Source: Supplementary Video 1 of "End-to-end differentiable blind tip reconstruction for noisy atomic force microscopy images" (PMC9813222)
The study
In atomic force microscopy (AFM) the shape of the scanning tip distorts the image. The authors write a new way to estimate the tip shape from the images alone (blind tip reconstruction, BTR), compare it with the original algorithm, and use each estimated tip to deconvolve the images.

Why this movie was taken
It applies both methods to real high-speed AFM data recorded earlier by Kodera et al. Purified tail-truncated myosin V (M5-HMM), a two-headed motor, is imaged with ATP and actin filaments held on a lipid bilayer on mica, in tapping mode. No cells or fluorescent markers. Top panel: measured data. Bottom left: deconvolved with the original BTR tip. Bottom right: deconvolved with the differentiable BTR tip. Colour is height, from -1 nm (black) to 4 nm (pale yellow). Each field is 150 by 75 nm (80 by 40 pixels, 1.875 nm each); the tip scans along x. The 30 AFM frames play at 5 per second; real frame interval not given, and no clock is printed.

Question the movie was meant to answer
How do the molecular surfaces look over time in the measured data and after each deconvolution?

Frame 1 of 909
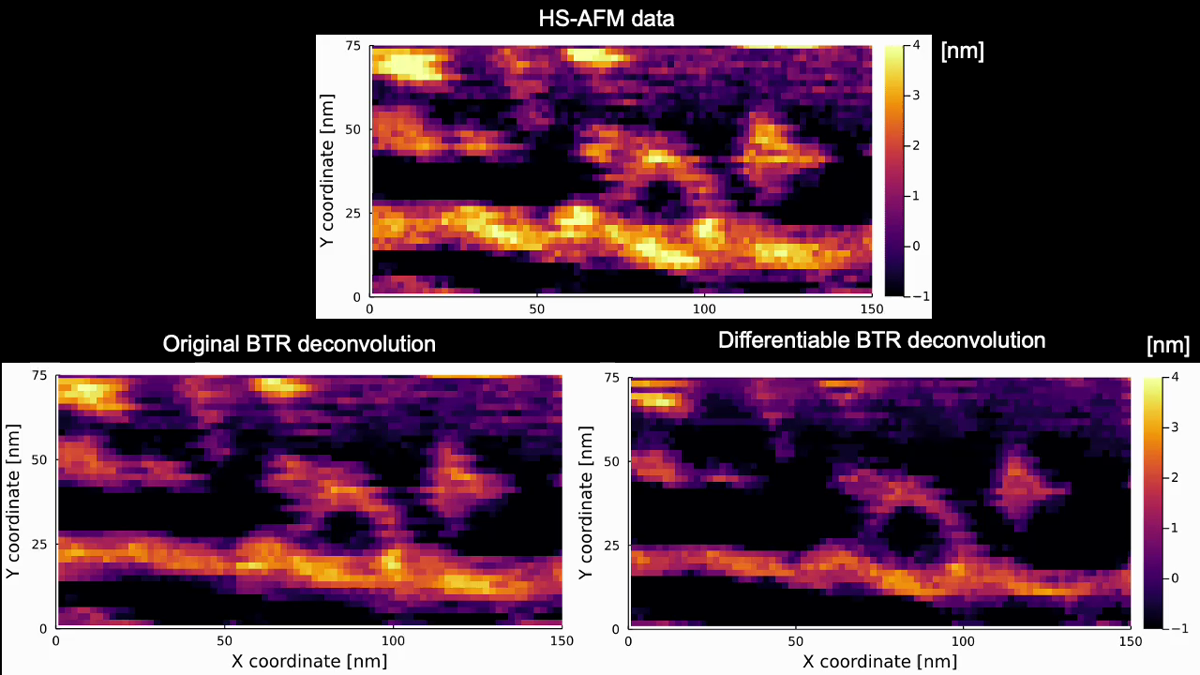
A single myosin V appears to be standing on an actin filament with both heads bound, the pose in which this motor waits between steps. Each M5-HMM dimer has two actin-binding motor heads, two long necks (lever arms stiffened by bound calmodulins) and a short coiled coil joining them, with the cargo-binding tail removed. From earlier work, the rear head binds ATP and lets go, the front neck swings forward, and the freed head rebinds about 72 nm beyond its old site, moving the molecule about 36 nm.

Here two tall spots on the filament, nearly 40 nm apart, are probably the heads, close to actin's helical half-pitch of about 36 nm. The necks run from them into an arch. Oblique ridges along the filament fit actin's helical twist. A knob joined to one side of the apex and a compact body off the filament are probably streptavidin on the bilayer: these assays scatter streptavidin there, and M5-HMM was not seen to bind the bilayer itself (PMC4256461). The short coiled coil may lie in the bridge between apex and knob.

A blunt tip widens every molecule, so the experiment asks how much of these outlines is protein. Both deconvolutions slim the actin; the differentiable version does so more and opens the gap between the necks. One frame cannot yet show walking or its direction.

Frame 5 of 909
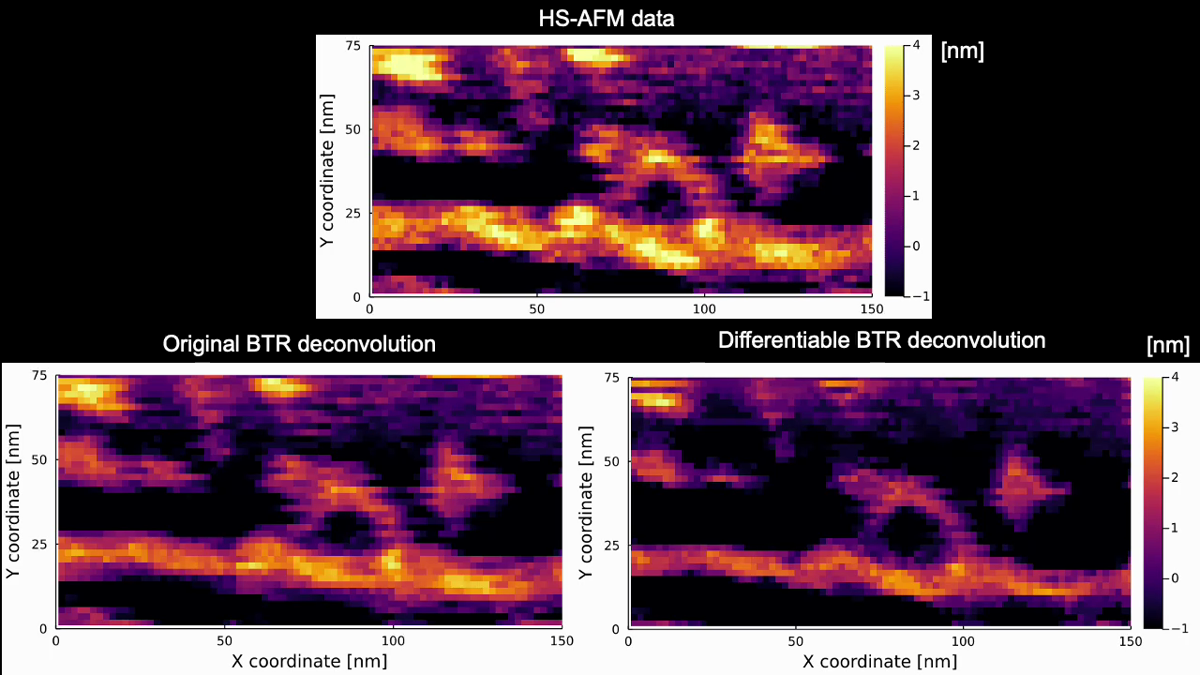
The myosin V has not been sampled again over this interval, so nothing can be said yet about whether it stepped or stayed put. Both presumed heads, the neck arch and the actin ridges are unchanged, and even the fine height noise on the bilayer repeats. Independent scans of a thermally moving protein would not match that closely, so this is one AFM scan held on screen.

The stillness is therefore not evidence of a long two-head-bound wait, which in earlier work lasts until the rear head releases ADP and binds ATP. The first informative comparison will come with the next scan.

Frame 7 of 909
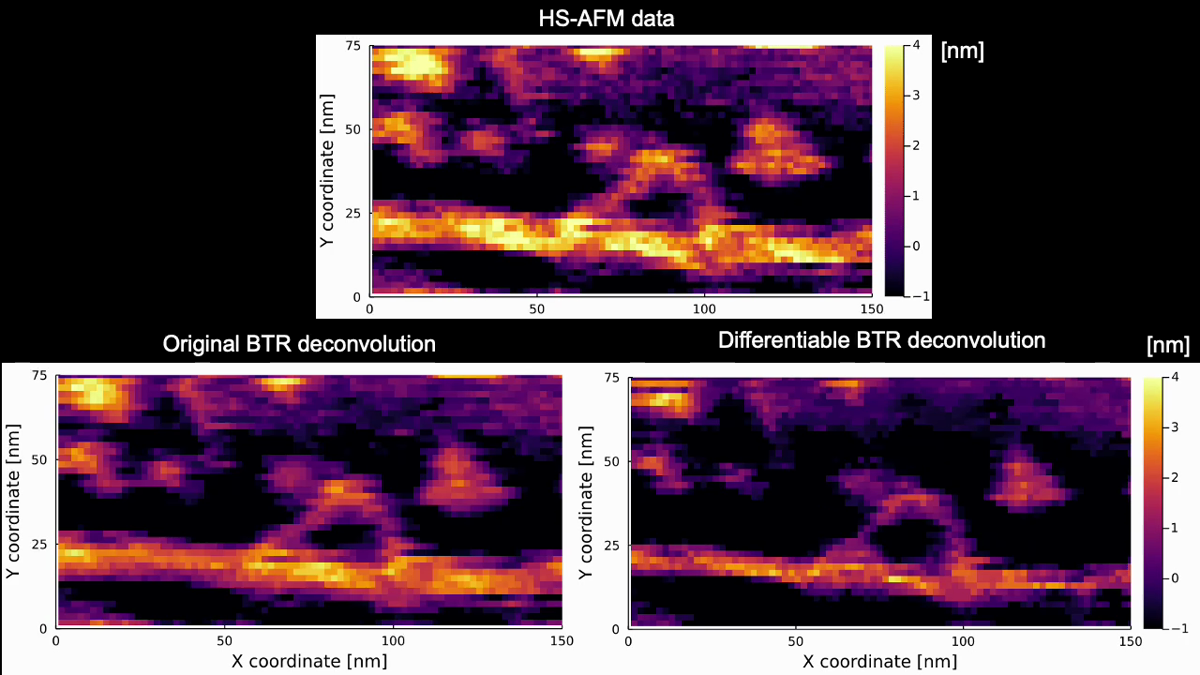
Myosin V has now been scanned again and has not stepped: both presumed heads remain at their actin sites, nearly 40 nm apart, with the neck junction above almost the same stretch of filament. A completed step should have moved one head about 72 nm.

What changed is the necks' shape. The arch is now more triangular, and one neck runs fairly straight from the junction down to its head, where it was poorly resolved before. The knob beside the apex now looks separate from it, as expected if it is adsorbed streptavidin and the link seen earlier was the short coiled coil or tip broadening. Probably the necks fluctuate thermally while both heads hold on, although tip force or noise could also reshape such thin links. The off-filament body also changed outline but stayed put.

Both deconvolutions keep the two-legged pose, so it does not depend on the tip estimate.

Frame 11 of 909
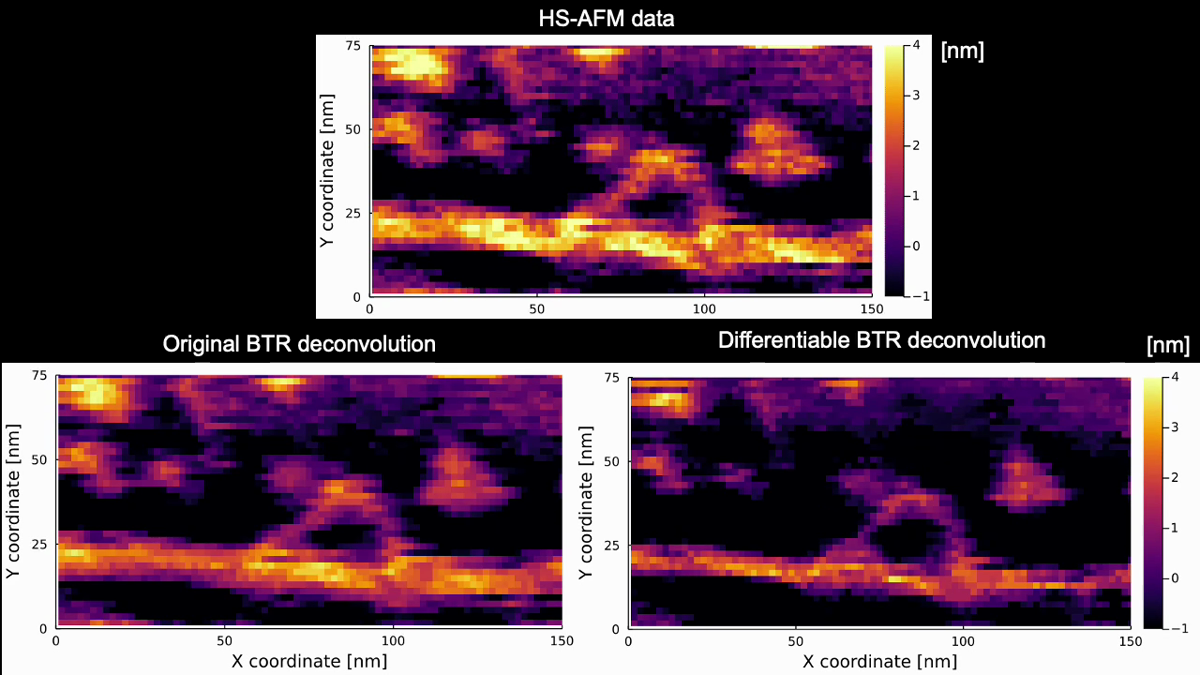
Myosin V has not been scanned again, so this interval says nothing new about stepping or neck motion: both presumed heads, the neck arch, the separate-looking knob and the bilayer's height noise all repeat exactly. With a new scan first seen at frame 7, each scan probably lasts about six video frames, so 30 scans would fill only some 180 of the 909, and the same sequence may be looped. A later return to this pose need not mean that the motor walked backward.

The held scan does suggest which way it might walk. The neck nearer the knob slopes at roughly 40 degrees to the filament, while the other drops more steeply and bows outward, so the junction sits closer to that second head. In earlier HS-AFM work on myosin V waiting on two heads, the leading neck was straight or slightly curved outward, and the short coiled coil mostly tilted toward actin's minus end, that is, rearward (PMC4256461). If that applies here, the steeper, outward-bowed leg leads, but tip distortion makes this only a guess for the next scans to test.

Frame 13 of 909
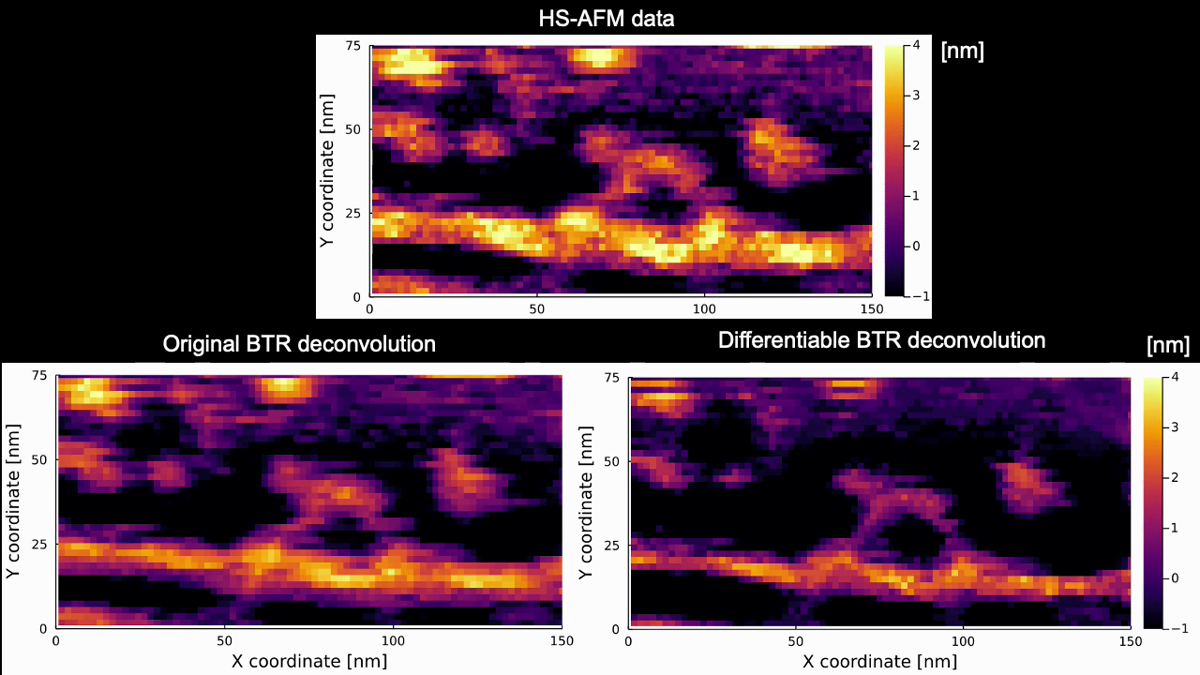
Myosin V is still waiting with both heads on actin in this third distinct scan, while its necks keep flexing. The presumed heads stand out again as tall spots about 40 nm apart at the same sites, beside actin ridges that have hardly moved, so no completed step separates these scans. The off-filament body also stays put but changes outline.

The arch is now lower and rounder, and the knob beside its apex joins it again, most clearly after differentiable deconvolution. The knob itself has not moved, so what changes is probably the link: the short coiled coil lying toward the knob in some scans, or tip broadening that closes a small gap.

The guess about walking direction survives, though only weakly. The leg on the far side from the knob no longer bows outward so simply, but it is still the steeper one, and the junction still sits about 3 nm closer to its head than to the midpoint. Curvature therefore looks like thermal bending or noise, while the overall lean of the arch has so far persisted.

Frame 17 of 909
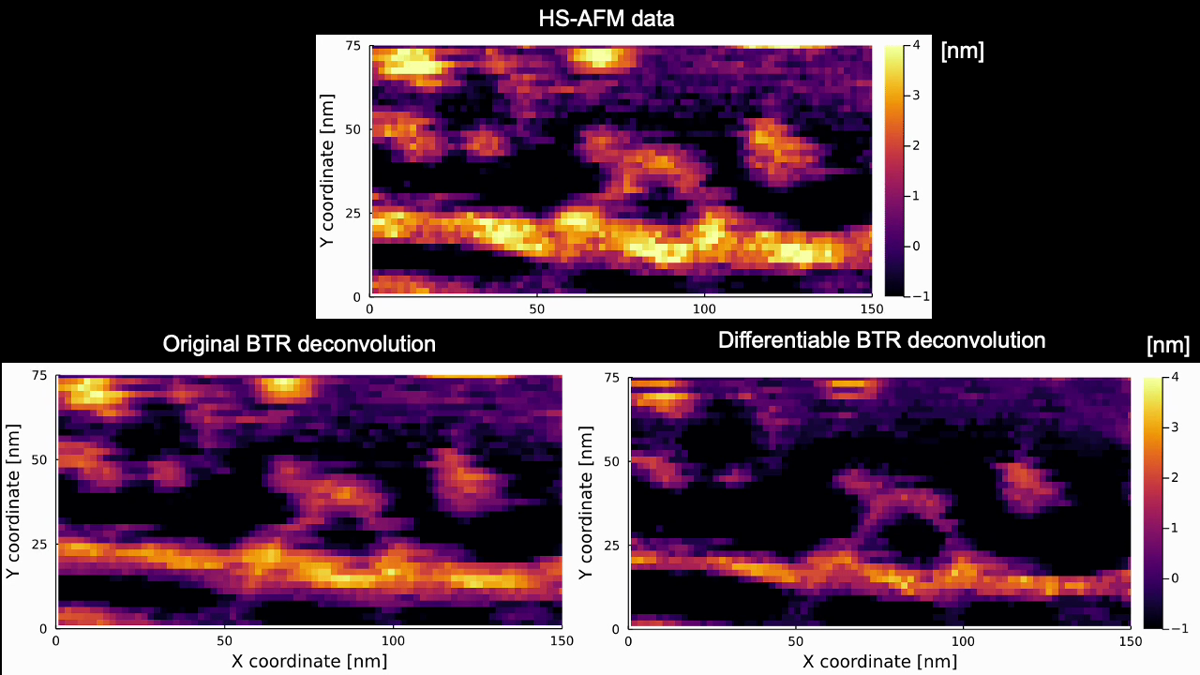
Myosin V has not been sampled again, so there is no new evidence of stepping or neck flexing: both presumed heads, the arch with its joined knob, the off-filament body and the bilayer noise all repeat from the third scan. This fits my estimate of about six video frames per scan.

The held scan does allow a check on the molecule's identity. From each presumed head to the top of the arch is roughly 25-30 nm, about what a neck of some 24 nm (its length in earlier structural work) plus part of the motor head should span. Two such legs can bridge sites about 40 nm apart only by leaning toward each other, which supports reading the arch as one dimer bound by both heads. The necks look fused above a small gap after the original deconvolution, but the differentiable one separates them into two thin legs, so much of that apparent fusion is probably tip broadening rather than necks lying together.

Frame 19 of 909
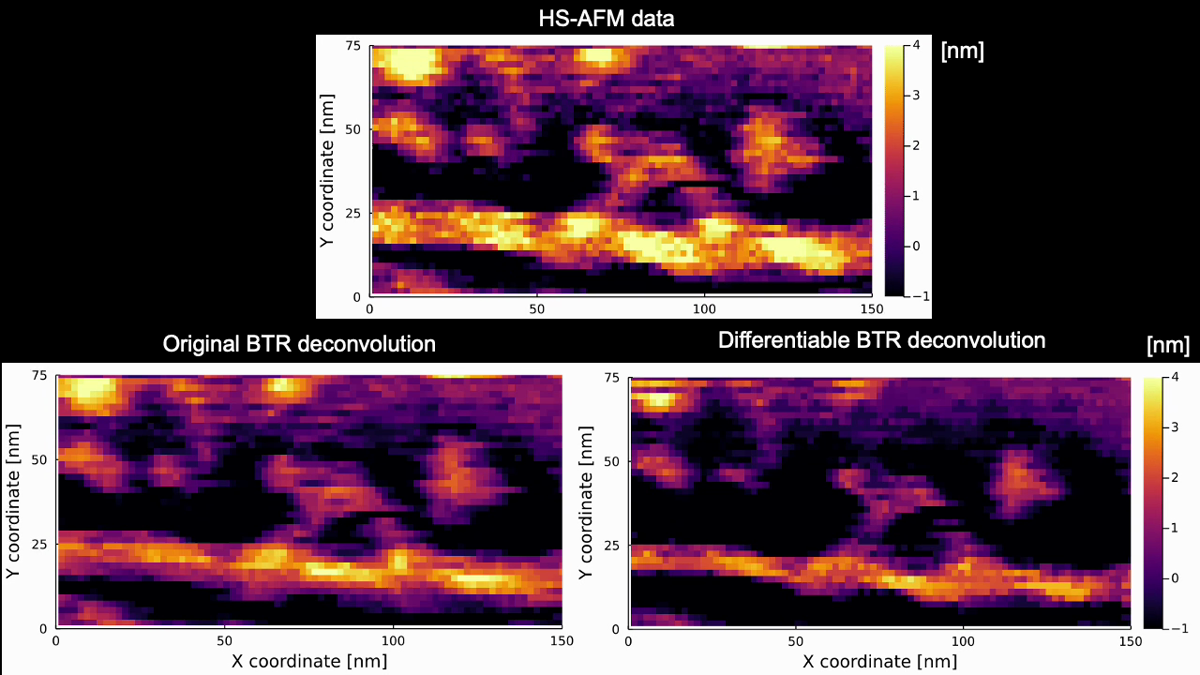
Myosin V still holds actin with both heads in this fourth scan, but the neck farther from the knob now looks interrupted. Both presumed heads remain tall spots about 40 nm apart at their earlier sites, so no step has been completed. The upper part of that neck slopes down from the junction and ends at a narrow low strip, below which a short stump still rises from its head. The other neck still reaches the filament.

A real break is unlikely, because the parts on either side have barely moved. The gap is only a few nanometres deep and runs mostly along the tip's scan direction, so the neck probably bent away while those lines were being scanned, or the tip briefly lost contact with it. The gap is already in the measured data, so deconvolution did not create it, though the differentiable version widens it.

The knob still meets the apex at the same place as before, while the broken-looking neck beside it changed, so the two behave independently.

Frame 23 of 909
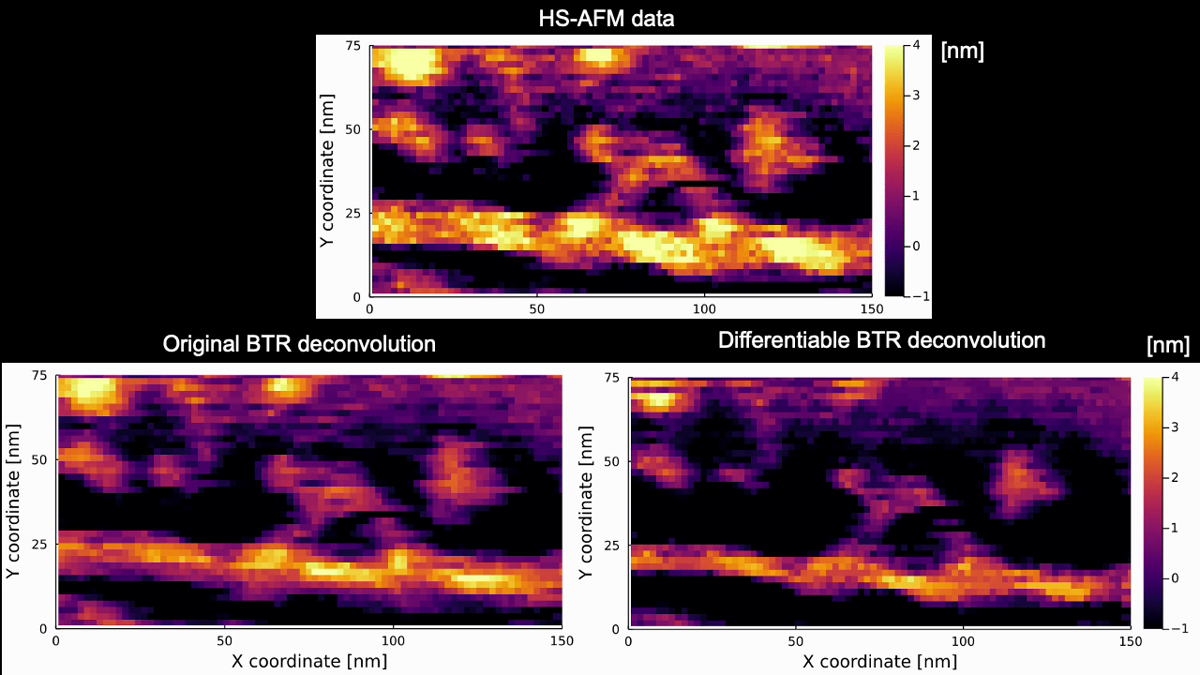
Myosin V has not been sampled again. The interrupted neck, the knob meeting the apex, both presumed heads and the bilayer noise all repeat from the fourth scan, so the lasting gap does not mean the neck stayed bent or detached.

The held scan does show how the heads sit on actin. Both tall spots lie on the same flank of the filament, the side facing the neck arch, and each falls between two neighbouring oblique ridges, at about the same point in the helical repeat. In earlier work, myosin V spans roughly one actin half-pitch, so that both heads find similarly oriented subunits and the motor walks straight instead of spiralling around the filament. The matched positions fit that. However, the ridges look about 45 nm apart, wider than the heads' spacing of about 40 nm and the expected 36 nm or so, and pixel size, drift or tip shape could account for the difference.

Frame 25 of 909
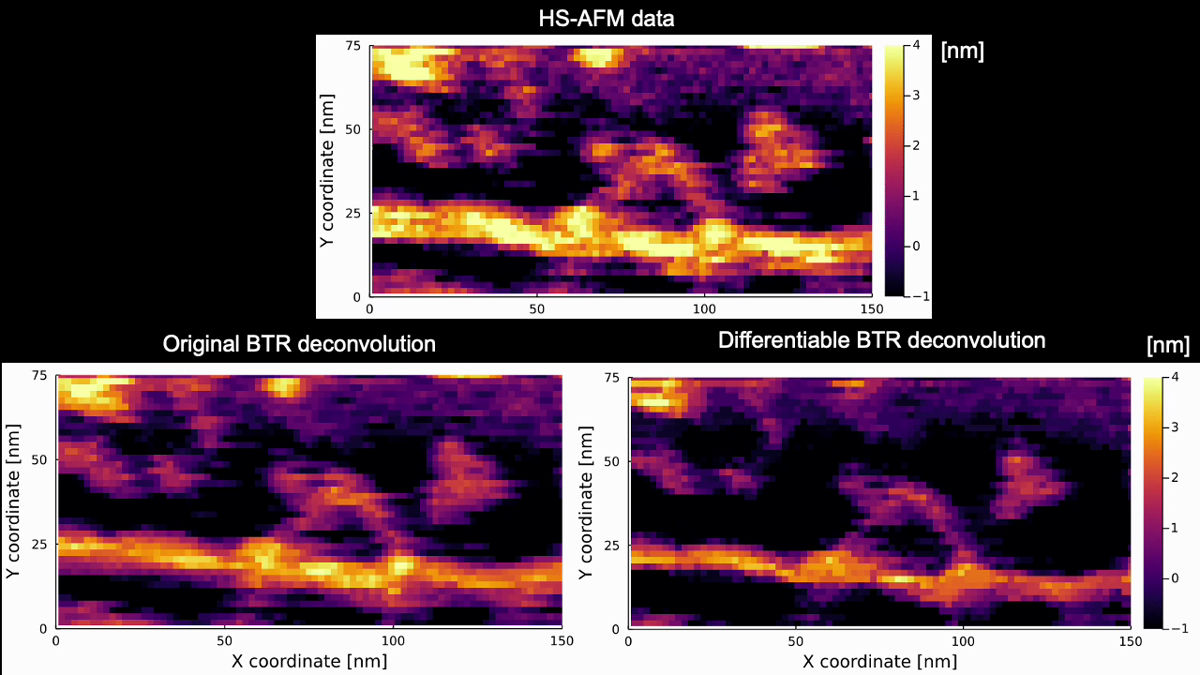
Myosin V still grips actin with both heads in this fifth scan, and the neck that looked interrupted is whole again. It now runs as one continuous curve from the junction down to its head, in the measured data and after both deconvolutions. So the gap was not a lasting break; a brief bend or lost tip contact during a few scan lines remains the better explanation. Both presumed heads keep their sites about 40 nm apart, so no completed step separates the scans.

The restored neck bows outward and is steep, while the one nearer the knob slopes more gently to its head but is fainter. The junction again sits about 3 nm closer to the steep leg's head than to the midpoint, as in every scan so far. That steady lean, more than the varying curvature, supports the steep leg as the leader, though a skewed tip could also tilt the arch.

A slender arm runs from the apex back over the nearer neck to the knob. It may be the short coiled coil lying rearward, with the knob itself staying where it was. The off-filament body has again changed outline without moving away.

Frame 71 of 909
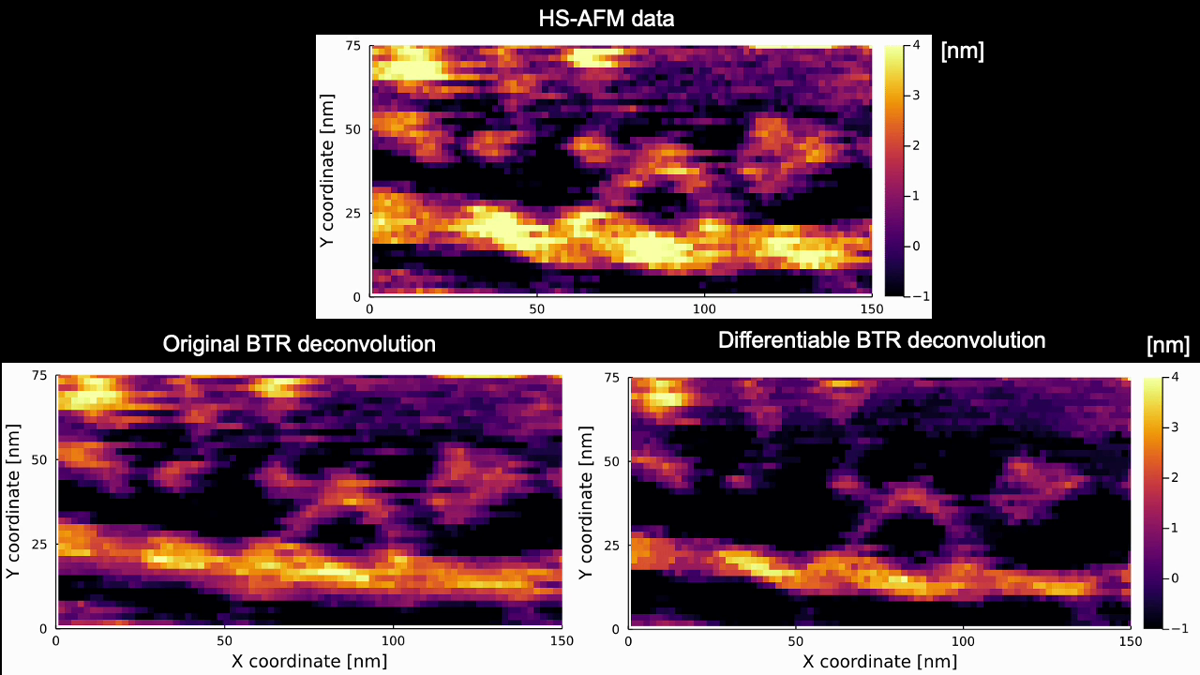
Myosin V stays locked on actin by both heads through the further scans sampled here, so its two-head wait now spans about twelve scans. Two bumps remain near the same sites, about 40 nm apart, although the one farther from the knob is slightly lower in the latest scan and its neck is fainter. The arch is alternately rounder and more triangular, with no progressive lean, as expected if the necks bend thermally between fixed heads.

In earlier work the wait ends when the rear head releases ADP and binds ATP; strain also slows ADP release from the front head. This appears to be the recording described elsewhere as taken at 1 µM ATP with 146.7 ms per scan (PMC9100425). If so, the wait has lasted at least about 1.8 s, and at 1 µM ATP it is limited mainly by how rarely ATP reaches the rear head (PMC4391024).

The knob barely moves while the arch changes, and in the last two samples a gap separates it from the apex, as expected for an adsorbed protein. If the coiled coil sometimes bridges to it, that link comes and goes.

